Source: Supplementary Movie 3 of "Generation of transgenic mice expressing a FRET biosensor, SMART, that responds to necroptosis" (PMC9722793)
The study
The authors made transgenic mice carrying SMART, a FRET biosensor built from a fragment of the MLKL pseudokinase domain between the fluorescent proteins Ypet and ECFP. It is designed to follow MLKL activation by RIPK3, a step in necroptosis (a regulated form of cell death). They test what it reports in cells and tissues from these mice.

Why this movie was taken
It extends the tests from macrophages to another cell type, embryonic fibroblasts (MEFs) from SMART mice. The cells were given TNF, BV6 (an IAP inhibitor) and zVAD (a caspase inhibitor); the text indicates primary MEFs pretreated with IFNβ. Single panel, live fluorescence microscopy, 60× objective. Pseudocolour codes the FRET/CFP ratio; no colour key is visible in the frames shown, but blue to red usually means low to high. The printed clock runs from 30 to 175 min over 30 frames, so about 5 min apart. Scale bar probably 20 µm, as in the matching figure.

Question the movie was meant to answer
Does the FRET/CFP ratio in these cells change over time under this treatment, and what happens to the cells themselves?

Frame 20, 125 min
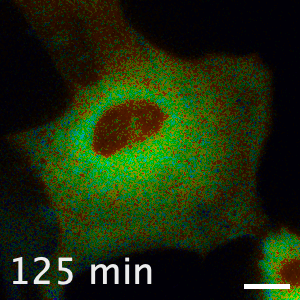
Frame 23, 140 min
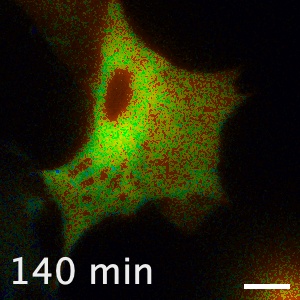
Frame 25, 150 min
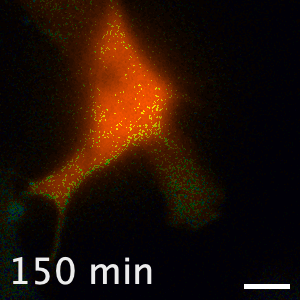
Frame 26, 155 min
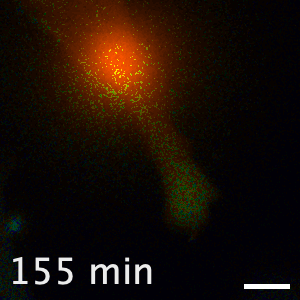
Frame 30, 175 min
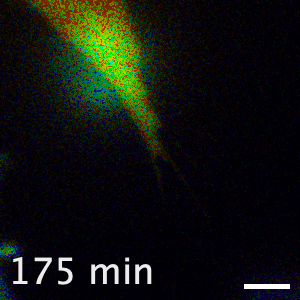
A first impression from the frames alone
The SMART ratio falls before the fluorescence is clearly lost. Seen: at 160 min the glow is about as strong relative to the neighbour's process as at 155 min, yet its ratio has already slipped. It reads intermediate at 165 min as the glow weakens. The cell stays defocused throughout, so defocus alone does not set the high ratio. Inference: two steps may exist, a change in sensor state (loss of ATP, ions or pH, or disassembly of the activating complex as small pores open) followed by escape of the sensor protein. This could separate small-pore permeabilisation from gross rupture. Display rescaling and the underlying neighbour limit the intensity comparison to a relative one.

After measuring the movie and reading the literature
Sensor ratio slips before dying cell dims
In one of the two dying mouse fibroblasts in this movie, the necroptosis sensor's colour ratio slips slightly in one five-minute step while the glow stays about as bright, and then both fall; the cause was not tested.

The cause could not be tested: there are no raw FRET or CFP images, no dye and no pH, ion or ATP readout. What can be asked is whether SMART's ratio slips before the dying fibroblast loses its light.

In 1 of 2 dying fibroblasts it does, over one five-minute step. At the glow centre the share of pixels in the top ratio bin is 0.91 at 155 min, 0.61 at 160 and 0.22 at 165; the first drop appears in every ring and on both sides. Brightness is autoscaled, so I scaled it by pixel noise: the glow changes by -4 to -9% from 155 to 160 min, within error, then falls by about 58% at its centre. Against the neighbour it rises slightly first. Glow width is steady, and glow away from the neighbour falls too. The slip is small, perhaps 0.03-0.04 ratio units (inferred), because the colour scale is clipped.

Several measurements go the other way. Total light in the field is already down 15% from 150 to 155 min and 22% by 160, so slow earlier loss is possible. The second fibroblast shows no lead: still high at 140 min, almost dark at 145. In the necroptotic macrophage brightness slips as early as the ratio. In two pyroptotic cells the ratio reaches its floor while about two thirds of the light remains, but light falls in the same step, and an unburst cell there also drifts.

My best guess, at about 40%, is a change in the sensor's environment as the membrane begins to fail, not specific to MLKL, followed by escape of the protein. The ratio also ends low in pyroptosis and in the paper's apoptotic fibroblast, where it had not risen, which speaks against simple reversal of MLKL sensing. Background, channel-dependent defocus and coarse sampling remain serious rivals.

The paper describes the decline in macrophages and tentatively attributes it to sensor release. Its fibroblast figure stops at 155 min. The nearest precedent is the 2018 SMART paper: in CCCP necrosis the ratio fell before SYTOX entered; its necroptosis traces, which I could not view, may show the same. What is left as new is the order after the necroptotic peak, in one cell. The deciding test is background-subtracted FRET and CFP at under 1 min, with an impermeant dye, an inert cytosolic protein and a SMART mutant that cannot respond to MLKL.

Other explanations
(1) Optics or processing: unsubtracted low-ratio background, channel-dependent defocus, sequential exposure of a moving cell. FOR: strong defocus, late blue halo, no raw channels, no background subtraction mentioned in the Methods passages read. AGAINST: at 160 min the bright centre falls at least as much as the dim rim, the reverse of simple dilution; width stable. About 30%.
(2) Ratio and light falling together, through sensor release, as the authors suggest for macrophages; the apparent order then comes from clipping, rounding and 5-min sampling. FOR: second MEF and macrophage; total light down 15% by 155. AGAINST: centre and half-glow are flat from 155 to 160 while every ring's ratio shifts. About 20%.
(3) Specific loss of the activating RIPK3/MLKL complex. FOR: follows the ratio peak. AGAINST: the ratio also falls in pyroptosis and apoptosis, where it had not risen. About 10%.
(4) Neighbour mixing or rescaling: rejected as main cause, by off-neighbour glow and because hue is separate from brightness.

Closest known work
Nearest, opened: PMC6203740 (SMART 2018). With CCCP the SMART ratio 'rapidly decreased over time even prior to SYTOX positive staining'. Same: SMART ratio falls before the cell is permeable to a dye. Differs: RIPK3-independent necrosis, no prior rise, compared with dye entry and not with sensor loss. It also shows HMGB1 leaving the nucleus before the cell in necroptosis. Its figures could not be viewed; Fig. 3a plots ratio with SYTOX in necroptotic cells and may already hold this timing. Left as new: at most, the order after the necroptotic peak, in one MEF.
PMC6294780 (opened): ion flux and swelling precede dye entry in pyroptosis; no FRET sensor.
PMC6551708 (opened by keyword): summary of the 2018 work, nothing on the decline.
PMC9722793 (source, opened): decline, not order.
PMC4047046, PMC8471286 (not opened, abstracts): YFP sensors respond to chloride and pH. PMC7556867 (not opened, abstract): ATP loss in apoptosis.

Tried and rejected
Neighbour mixing: rejected by off-neighbour glow. Rising pixel noise alone: unlikely, as 155 and 160 min have similar signal and all rings shift. Changing focus: width stable from 155 to 165 min. Raw display brightness: unusable because of per-frame autoscaling. Noise scaling check: the upper-left neighbour's displayed signal falls from about 39 to 25 over frames 17-25, yet is 65-76 after scaling (my arithmetic); it then reads 118-130 at 155-160 (glow contamination) and 40-48 at 170-175, so the last frames are less reliable. In Movie 1 noise scaling failed (reference 283 to 428), so the reference cell was used. My first draft said 'confirmed' and leaned on pyroptosis as a repeat; withdrawn, because light fell in the same step there. Searches for permeability order and pH in necroptosis gave nothing closer.

